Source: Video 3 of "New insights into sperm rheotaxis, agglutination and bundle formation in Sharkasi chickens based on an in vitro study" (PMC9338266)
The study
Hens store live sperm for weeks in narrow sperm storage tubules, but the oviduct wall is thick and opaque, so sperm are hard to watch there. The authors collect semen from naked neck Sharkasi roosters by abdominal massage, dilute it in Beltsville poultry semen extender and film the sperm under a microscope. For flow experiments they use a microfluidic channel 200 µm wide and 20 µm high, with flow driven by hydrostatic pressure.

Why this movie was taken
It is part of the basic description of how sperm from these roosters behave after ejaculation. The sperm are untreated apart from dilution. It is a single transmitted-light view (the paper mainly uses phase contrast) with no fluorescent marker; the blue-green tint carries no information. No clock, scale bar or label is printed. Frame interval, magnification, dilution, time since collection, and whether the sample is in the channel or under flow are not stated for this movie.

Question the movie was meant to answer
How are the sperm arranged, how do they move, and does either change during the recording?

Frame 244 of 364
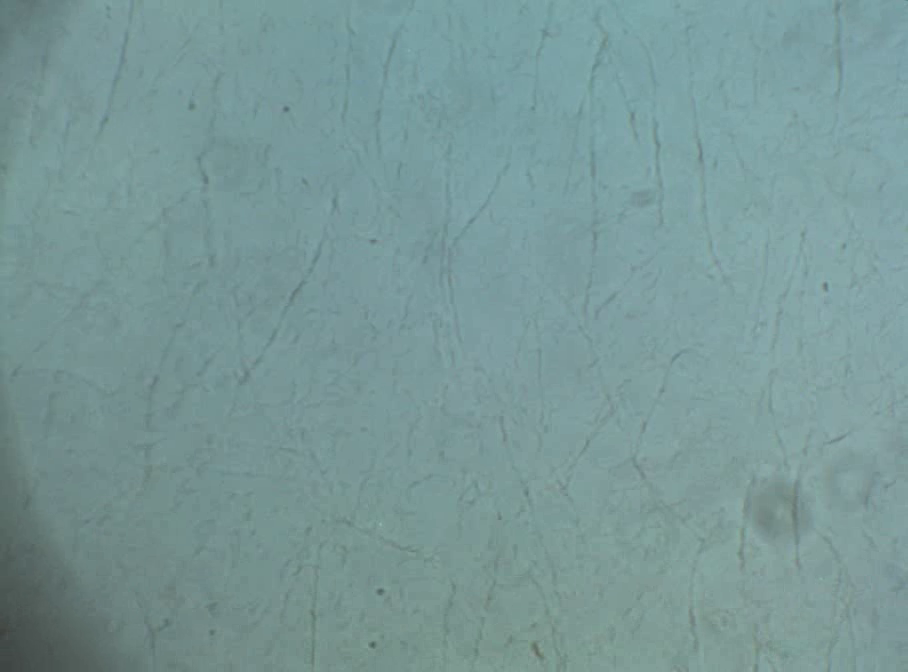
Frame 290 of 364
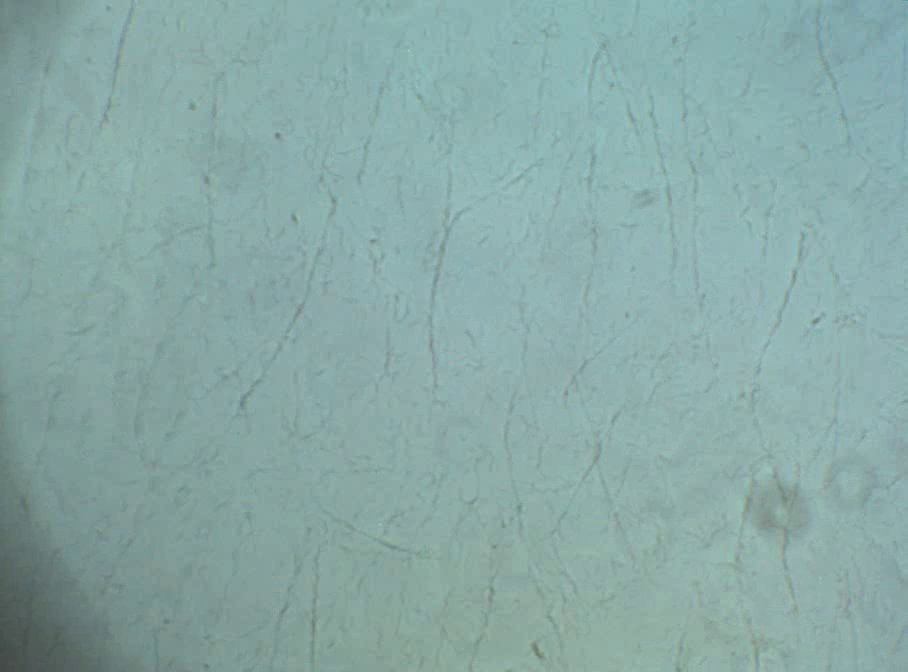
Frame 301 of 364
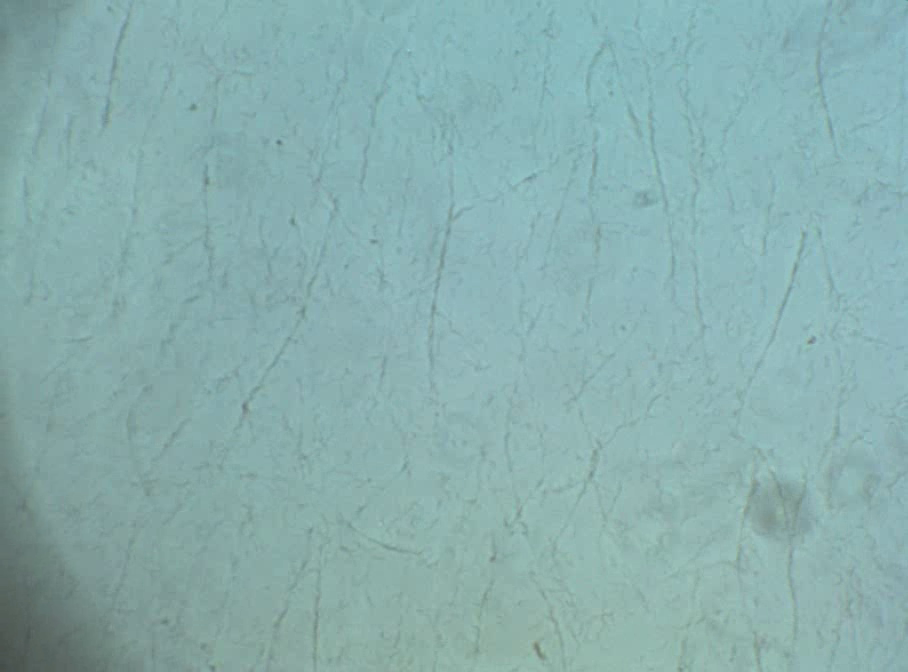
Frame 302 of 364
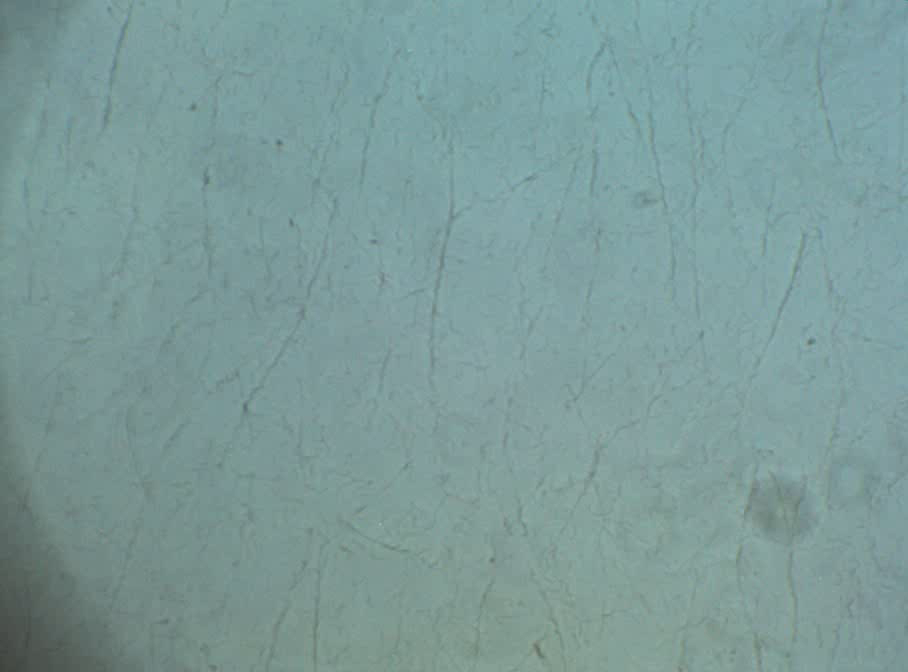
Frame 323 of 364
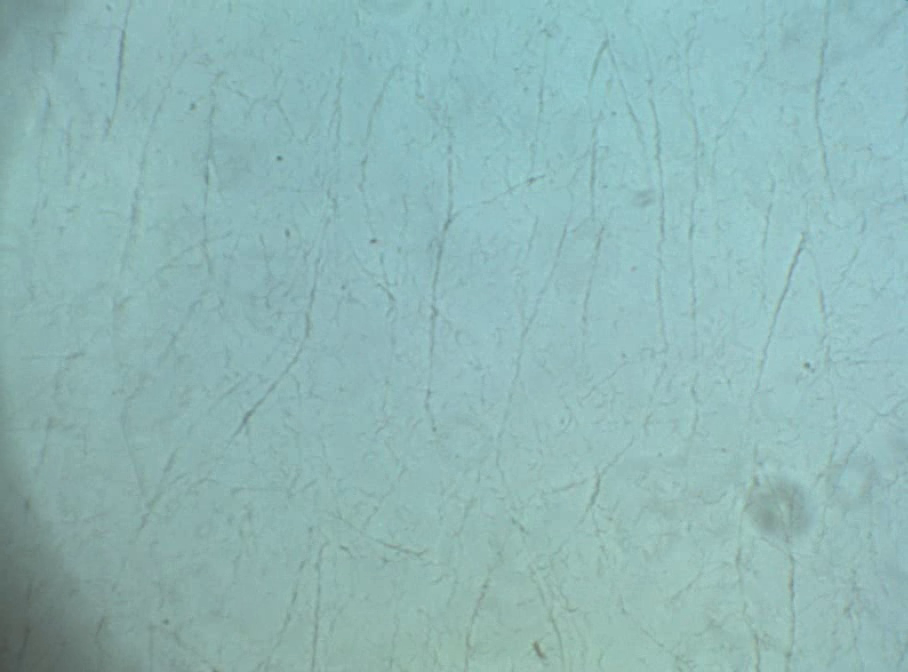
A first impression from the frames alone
A bundle junction zips up the axis against the particle drift. Seen: a branch leans into the neighbouring lengthwise bundle, the doubled part becomes one bold line, and the junction lies higher by frames 281-290 than at 249-260, while two nearby free particles move the other way. The creep then nearly stops. Inference: passive transport would carry the junction downstream, so adhesion, sperm sliding or upstream swimming probably closes it. Flow could still pull two held flexible strands together so that their meeting point moves upstream, so active motility is not proven.

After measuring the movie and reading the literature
Two sperm threads zip together both ways
In one event, two neighbouring threads of rooster sperm touched in the middle and closed into one darker line both against and along the drift, so the upstream creep of the fork does not by itself show swimming, although a dark mark on the side branch did travel upstream and outward at the same time.

No flow control, immobile sperm or depth view exists here, so no cause can be proved. What can be seen is one event, measured once.

Rooster sperm of this breed stick together into long threads. The first reader saw a branch close onto a neighbouring thread, with the fork rising while loose particles sank. That is real. Two strands lie about 15-25 pixels apart in frames 200-240, touch near frame 250, and become one darker line. The fork stands at about y=230-243 in frames 250-270 and 215-222 in 295-315. The doubled part gains contrast, -1.8 to -3.2, while the single trunk hardly changes. Dust shows a still stage; 18 of 20 moving spots go down.

The same contact also closes downwards: the lower legs are apart until about frame 265-278 and then join, over a longer distance. A zip opening from one touching point sends one end upstream and the other downstream. The rise of the fork alone is therefore no sign of swimming, and the argument that passive transport must carry a junction downstream fails.

One result goes against a purely adhesive reading. A dark mark on the branch travels outward and up, against the drift, from frame 252 to 304, and stops as the fork stops (one spot track agrees). The trunk does not climb and the lower stem slides down. The branch could be swimming, sliding, or pulled from its outer end; one mark cannot tell. I therefore give adhesion about 55% and active motion about 25%.

A crossing at two depths is less likely: no strong strand emerges left of the trunk below the contact. By frames 345-362 the branch base looks loosened or lower, so the join may not last. The tracked fork also drifts back for a while near frames 280-290, probably because of a stray ridge.

Video 6 shows a similar closing fork by eye, but its flow direction could not be measured. The four other movies opened were viewed only as sheets.

The source paper already says that threads thicken, catch shorter bundles and form nets, and Figure 2 shows Y-shaped connections. A sister paper says bundles attach into nets. Neither, in the parts read, follows a fork in time. Axon zippering is the nearest worked-out case, with adhesion against tension and a stopping vertex. This remains a small case of bundle joining, with one unexplained upstream mark worth a labelled repeat.

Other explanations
1. Active motion (a swimming or sliding branch draws the junction up), about 25%, raised from 6%. For: branch mark against the drift, same timing as the fork; 85% of bundles show positive rheotaxis in the source paper. Against: closure also runs downstream; trunk texture does not climb; one mark only, which could be a clump, a fold or pull from the branch's outer attachment.
2. Passive flow and slack pressing held threads together, about 13%. For: branch swings, lower stem slides downstream. Against: the branch mark goes against the drift, unless pulled from its outer end. Cannot be separated without a flow control.
3. Crossing at different depths, about 6%. For: single focal plane; branch base looks loose after 340. Against: no strong strand appears left of the trunk below the contact (ridge at most 1.13 then 1.0 of the 95th percentile, against up to 2.3 for the right strand before contact), while the right-hand ridge falls to 0.36-0.79 by 280-320. Time-averaging would under-read a moving strand.
4. Codec or exposure artefact, about 1%. The single-frame snap low on the stem at 278 may be partly codec timing.

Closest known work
PMC9338266 (source, opened): same video; reports threads connecting, sticking and thickening; no fork kinematics in the parts read. PMC9640612 (opened, Results and part of Discussion): Sharkasi bundles attach into a net in static medium and move with or against flow; no fork tracking. PMC5478281 (opened, passages): axon zippering, adhesion against tension, vertex advancing to a stop at about 0.3-2 um/min, including paired advancing zippers; same geometry and plateau, but axons, with measured forces. PMC13308056 (abstract in a check, not opened): capillary bundling of microtubules. What is left as new: the time course of one sperm-thread fork closing both ways, plus the outward-moving branch mark.

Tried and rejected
A fork speed from automated tracking: threshold-dependent, not reported as a speed. Debris-window cross-correlation: jumps of -17 px, dust window used instead. Separation map below y=280: patchy, so lower closure rests on kymographs and panels. My first conclusion that no material moves upstream: rejected for the branch after a check. Branch-tracing failures at frames about 254-257, 280-285 (inner part), 309 and 318 are visible; the mark is continuous across the usable frames. Flow direction in Video 6: too few tracks. Two searches for sperm-bundle merging or zipping found no report of it; this is not proof of absence.

